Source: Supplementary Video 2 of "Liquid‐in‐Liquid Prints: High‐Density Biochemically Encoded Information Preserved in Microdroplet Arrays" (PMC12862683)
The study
The authors print arrays of roughly 3 nL water droplets ("pixels") under oil on a glass-slide-sized surface with hydrophilic spots (250 µm wide, 450 µm pitch). They set each droplet's composition to write images or codes.

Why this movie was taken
It covers the prints containing living bacteria. It is an edited presentation with title slides and time-lapse sections. One motif is a hand-drawn tree; green and red pixels are visible, but the text does not say what the red reports. Another is a 25 × 25 droplet array designed as a QR code from two compositions: E. coli ATCC 25922 carrying an sfGFP plasmid (green), without antibiotic (1-bit, digital white) or with the bacteriostatic chloramphenicol (0-bit, digital black; pre-incubated, washed, then printed at 0.5 µg/mL). All QR pixels start at the same cell density (OD600 0.025). Imaging was by fluorescence microscopy, 10x objective, every 20 min; the QR section is labelled about 15 h. The tree programme runs about 16 h. Playback intervals between movie frames are unknown.

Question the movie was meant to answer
How does the fluorescence of pixels with different printed compositions change over time, and what does this do to the pattern across the array?

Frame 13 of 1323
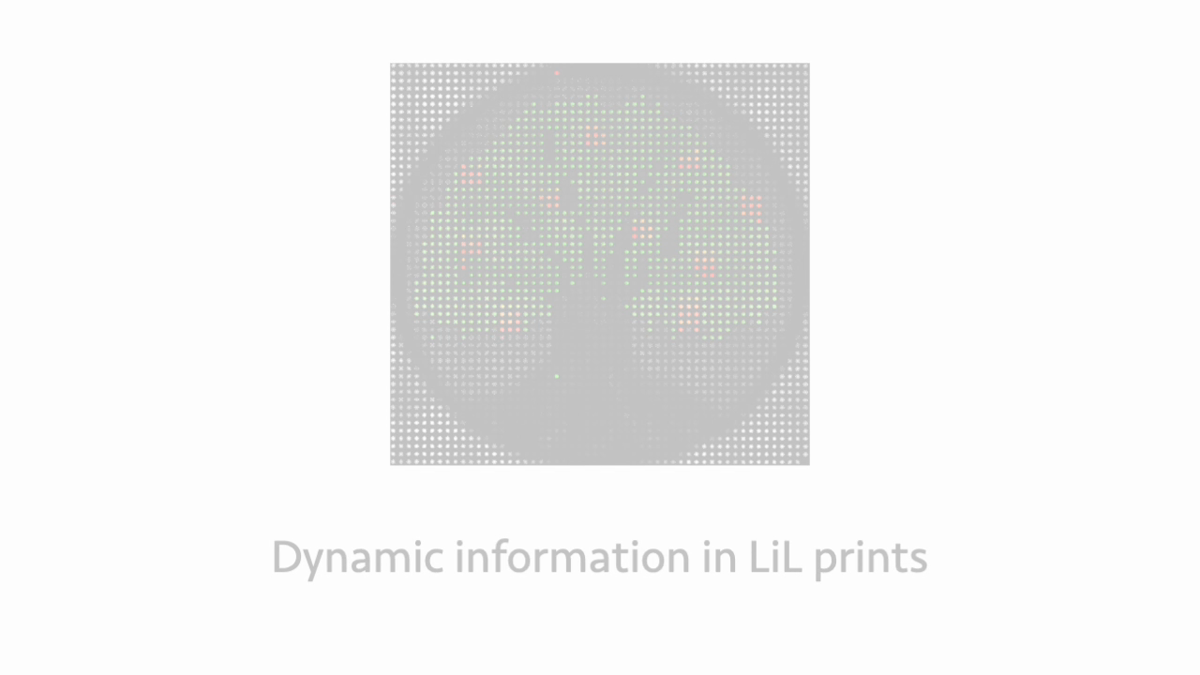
Each printed droplet is a small, closed culture. About 3 nL of water sits on a hydrophilic spot under oil, so any bacteria inside must grow on the nutrients they were printed with, while the oil should largely keep cells and polar solutes from reaching neighbouring droplets. In the QR array, E. coli carries an sfGFP plasmid, so a droplet's brightness reflects cell number multiplied by sfGFP per cell. Chloramphenicol blocks peptide elongation on the bacterial ribosome, which should limit both growth and synthesis of the reporter itself. Because all QR droplets start at the same density, the code should emerge only as drug-free cells outgrow inhibited ones. The experiment asks how printed composition becomes a difference in fluorescence over hours.

This opening title shows the tree print with its pattern already expressed: canopy droplets carry one signal, probably sfGFP, small fruit-like clusters carry a second, unidentified reporter, and the trunk is nearly dark. Signal stops sharply at the trunk's edge, as expected if droplets stay separate. One lone bright droplet within the trunk region may be a misprint or stray cells. The slide is faded and has no clock, so its brightness cannot reveal growth stage or serve as a time-zero baseline.

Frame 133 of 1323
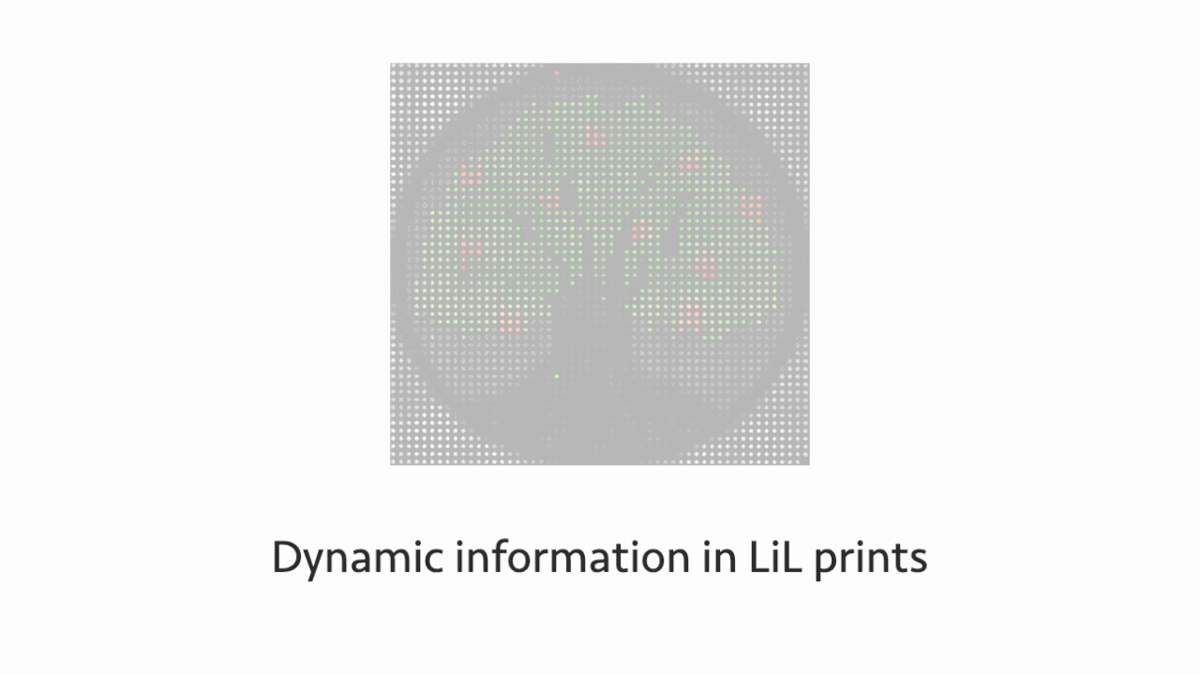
The bacteria show no measurable growth or reporter change here: the same still picture of the tree print fades in and out, so its rise and fall in brightness is not gene expression. Every canopy, fruit and stray droplet keeps its place and identity, including the lone bright one beside the trunk and a second-reporter droplet above the canopy, but a still image cannot test whether droplets leak or merge over time.

At full contrast, the print holds more than two levels of information. Droplets in the corners and around the canopy carry a graded neutral signal, which my earlier note left out; its source is not stated and need not be bacterial. Canopy droplets look paler toward the outside, probably because this layer adds to them rather than because those cells make more sfGFP. Fruit droplets also differ within a cluster, perhaps from mixed signals or unequal reporter levels.

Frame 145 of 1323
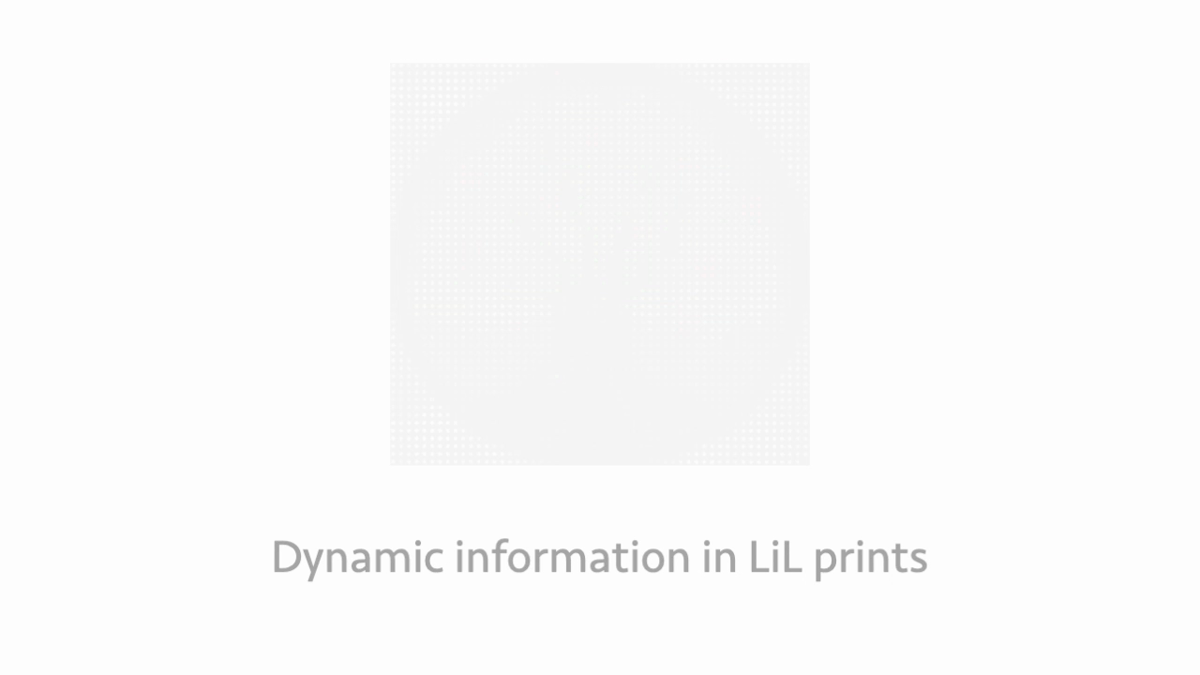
The bacteria did nothing measurable here: the still tree print is fading out with its title. The sfGFP-like canopy, second-reporter fruits and neutral background droplets all pale together, whereas real signal loss would probably differ between reporters and droplets. sfGFP is also known to be a stable protein, so living cells usually dim mainly by dividing it among daughters or by photobleaching, and neither would whiten the empty spaces between droplets as happens here.

The print therefore still shows only an endpoint pattern. It says where each reporter was present, but not when it switched on, how quickly the cells grew or whether inhibited droplets caught up. Those questions need the time-lapse sections.

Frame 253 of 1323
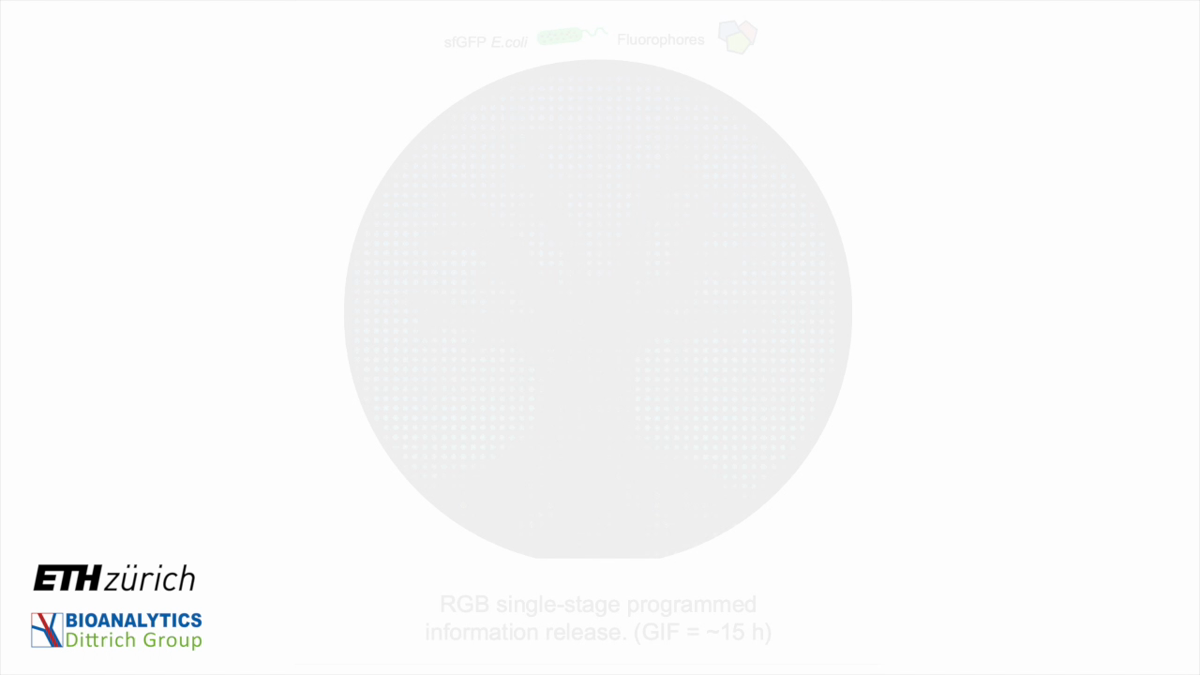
The tree print now appears to be a mixed system, with living E. coli making sfGFP in some droplets and ready-made fluorophores in others. The incoming legend names both, and the caption describes a single-stage "RGB" information release over about 15 h. This corrects my earlier reading of the fruits as a second, probably bacterial, reporter: they may simply hold dye, as may the neutral background droplets.

The two sources should behave differently. A dye should be visible from the start and stay steady or bleach slowly, whereas sfGFP must wait for cells to grow, translate the protein and mature its chromophore. "Release" here probably means bacteria revealing part of the image by growing, rather than a chemical leaving the droplets.

Faint droplets already flank the dark trunk, but the slide is still fading in, so their brightness cannot yet separate initial dye from accumulated sfGFP. No growth can be measured over this interval.

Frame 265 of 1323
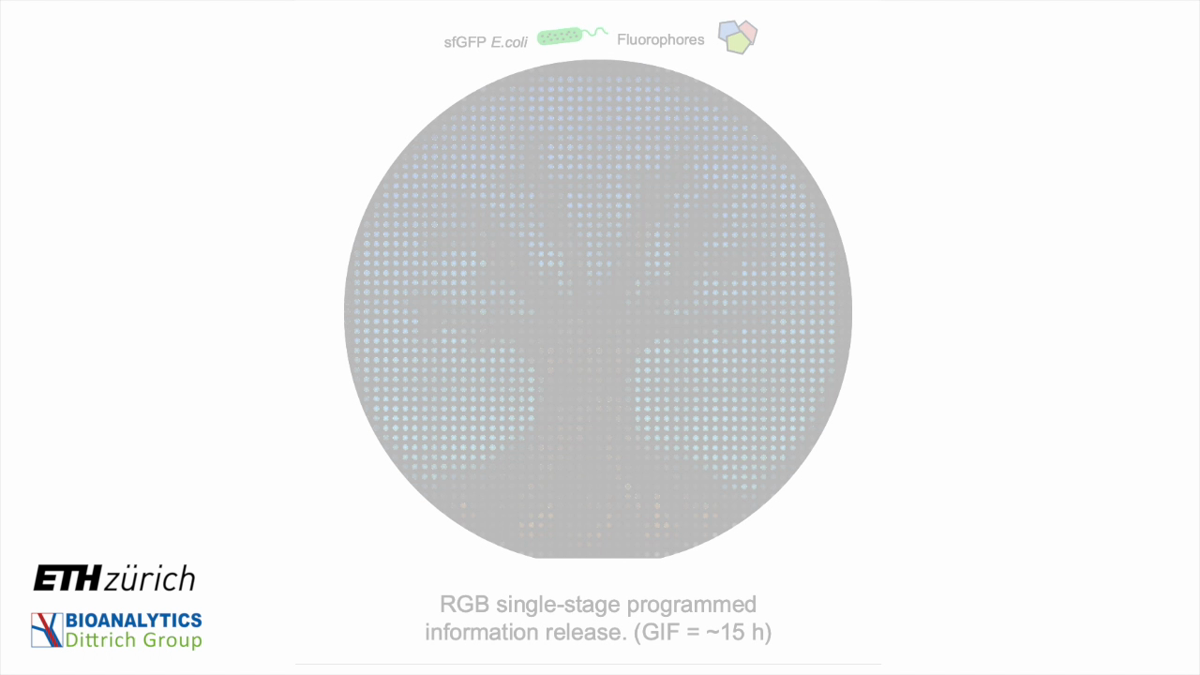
The tree print probably begins with its ready-made fluorophores already glowing, while any sfGFP from the bacteria is still too weak to pick out. The droplets around the trunk and between the branches shift smoothly in spectral character from the top of the scene to the horizon. Printed dye mixtures explain that gradient better than growing cultures, which would share one sfGFP spectrum and differ mainly in brightness. The trunk, broad branches and much of the ground stay dark, apart from very weak droplets, some spectrally distinct near the base. These dark regions could hold bacteria still too few to detect, weak dye or no reporter at all; only later growth can tell.

Droplets and caption brighten together as the slide fades in, so this rise is not sfGFP synthesis. My last note stretched this section's legend to the title tree's fruits; that may be a different print, so their reporter remains unknown.

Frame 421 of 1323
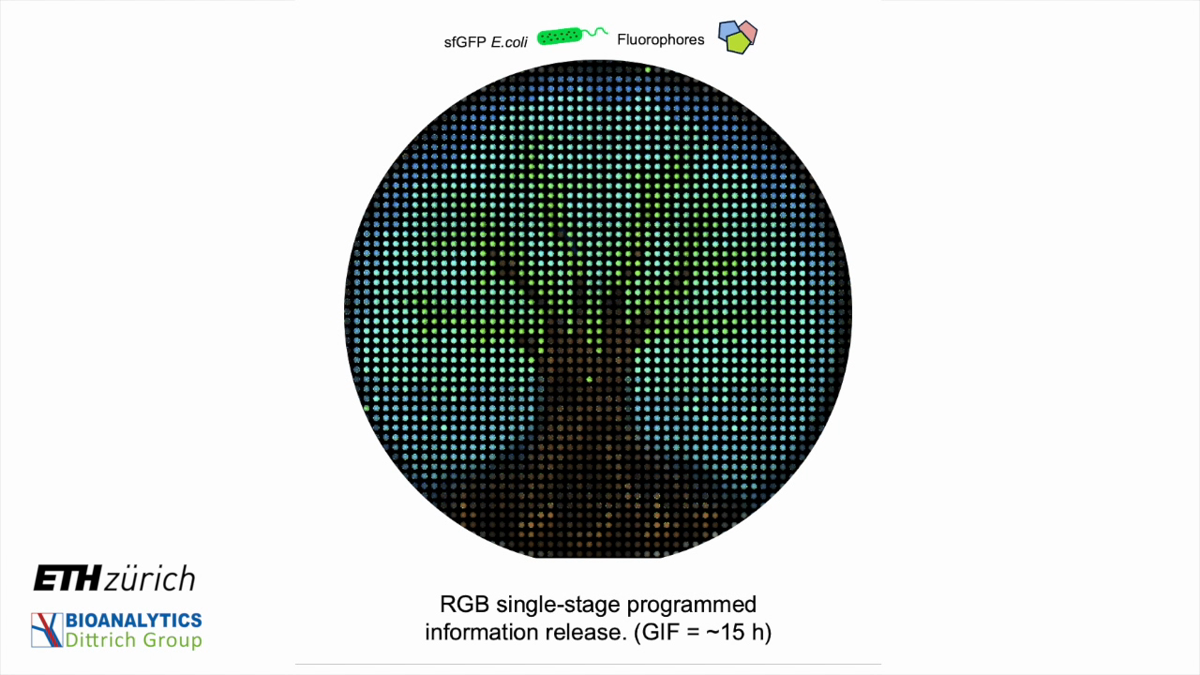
The E. coli are now revealing a leafy crown. After at most one quiet time-lapse image, canopy droplets begin to gain sfGFP almost together, pass half of their final gain about three images later, and then slow. That fits cultures seeded at similar density and close to detection when the sequence starts; the slowing probably reflects nutrient or oxygen limits, although the brightest centres of some droplets also approach the top of the display range.

The crown includes initially dark twig droplets and sky droplets between branches that already held dye, so many pixels apparently contain both sources. My last note treated those sky droplets as dye alone. The trunk, thick branch bases and outer sky largely keep their starting signals, so they probably lack bacteria, and the trunk's weak signal is probably dye.

Droplets along the crown's outer rim and beside the branch bases tend to reach half-brightness an image or two after the interior, as expected if they received fewer cells. A few isolated droplets, including one in the trunk, also light up late; stray founder cells would need extra doublings to become visible. The trunk droplet's neighbours stay unchanged, arguing against widespread leakage.

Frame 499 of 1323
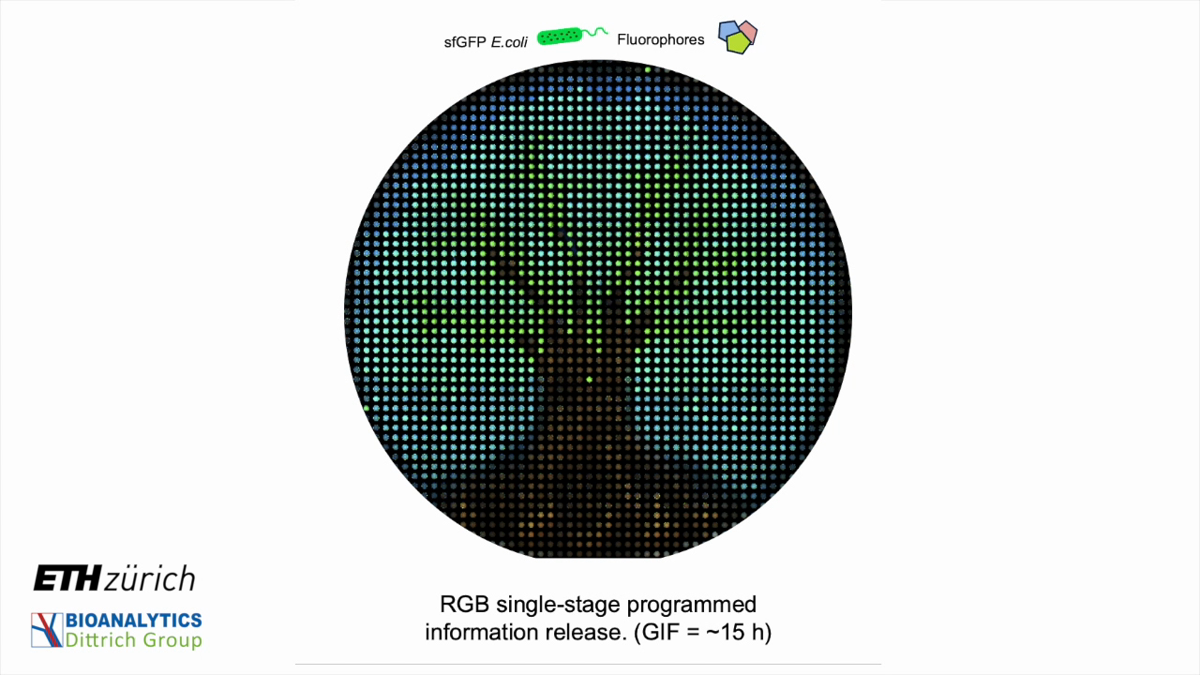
The E. coli in the crown have reached a plateau. The crown already had about 94% of its final sfGFP gain at the start of this interval, adds only the last few per cent, and then holds while further time-lapse images appear at the usual pace. The cultures have probably used up nutrients or oxygen in their 3 nL volumes and entered stationary phase, while stable sfGFP keeps them fluorescent without further division. The brightest droplet centres are near the top of the display range, so some continued gain could be hidden there.

The lone culture in the trunk is the exception: it started late and keeps brightening early in this interval before it too levels off. It has not visibly seeded its neighbours, and the dark branch bases remain distinct beside dense cultures, which supports confinement of cells by the oil. The outer sky and ground also keep their spectral differences, as expected for dyes that neither bleach strongly nor mix between droplets. Bacterial growth has thus added a stable crown to a largely unchanged dye background.

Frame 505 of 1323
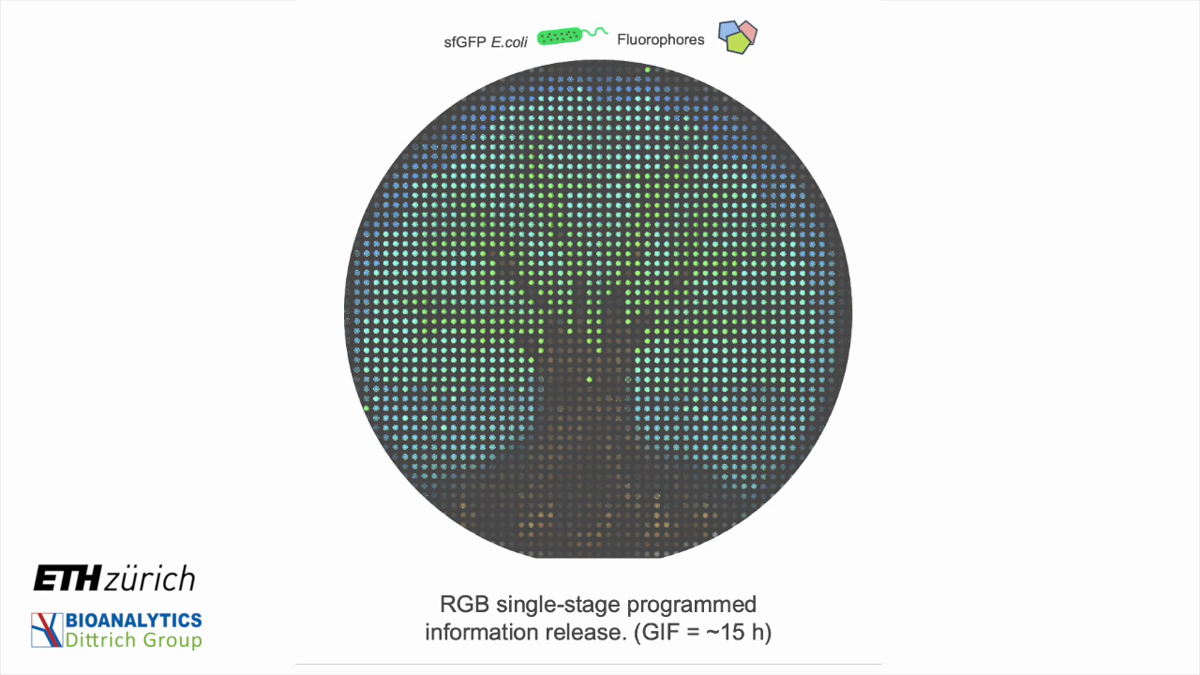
The bacteria show no new growth or reporter loss here: the section is fading out, and the empty spaces between droplets pale along with the cultures and dyes. Every droplet keeps its relative signal, so this is the endpoint of the programme.

That endpoint hints at what sets a culture's final brightness. The lone droplet in the trunk lit up late, yet it now looks about as bright in sfGFP as the dye-poor twig droplets of the crown. If it began with only a few stray cells, they have probably caught up, because nutrients and oxygen in each 3 nL volume, rather than founder number, limit the final yield. Display saturation could also make unequal cultures look alike. Scattered bright droplets among dimmer ones near the horizon fit the same idea, though they may have been printed deliberately. Their neighbours remain distinct, so the endpoint still gives no sign of widespread spread between droplets.

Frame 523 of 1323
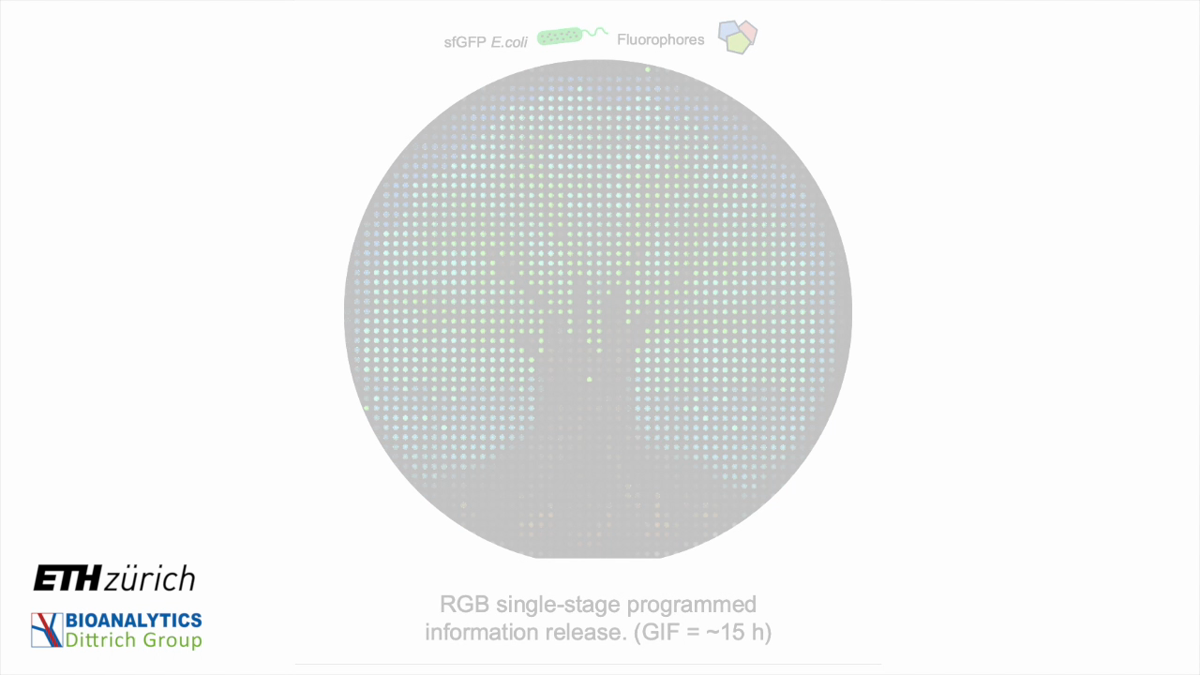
The bacteria show no measurable change: the same endpoint picture continues to fade out, with cultures, dye droplets and caption paling together, so none of this dimming is sfGFP loss or cell death. The lone bright culture in the trunk and its dark neighbours keep their relative signals to the end, but in a still image that adds no new evidence for confinement.

The completed programme does clarify "single-stage". The section showed one main wave of bacterial signal, the crown, with only scattered late droplets and no second region switching on. One group of cultures with a shared delay would explain that. A second stage would probably need cells held back by a lower starting density or by a growth inhibitor. Chloramphenicol does that job in the QR design, but nothing here shows that it was used in this tree.

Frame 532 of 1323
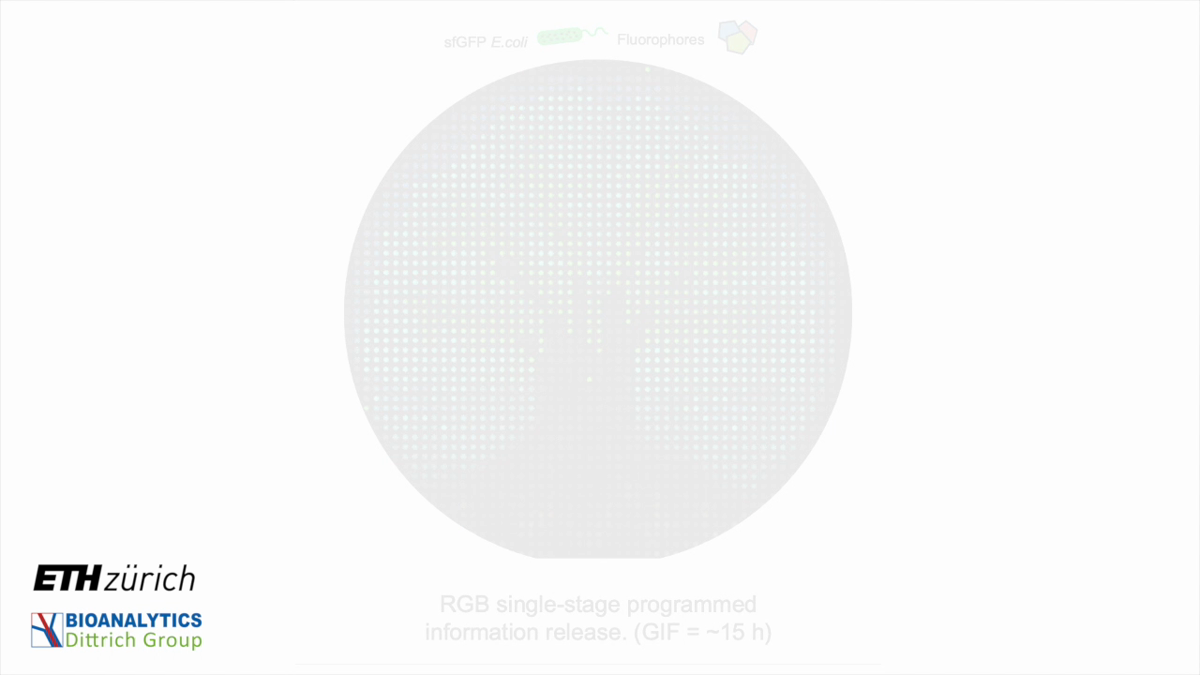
The E. coli and dyes show no change of their own, because the tree's endpoint picture has now almost faded out. The weakest droplets, in the trunk and ground, drop below visibility first, while the crown cultures and the lone trunk culture can still be made out. That order follows from how little contrast the weak droplets had to begin with, so it does not mean that their dye bleached or that cells there died.

This ends the tree's evidence: bacterial growth added one crown to a dye image and then held it. Without a drug-treated group identified in this print, the section cannot show how chloramphenicol changes growth or sfGFP output. That comparison needs the QR array, where all droplets start at equal cell density.

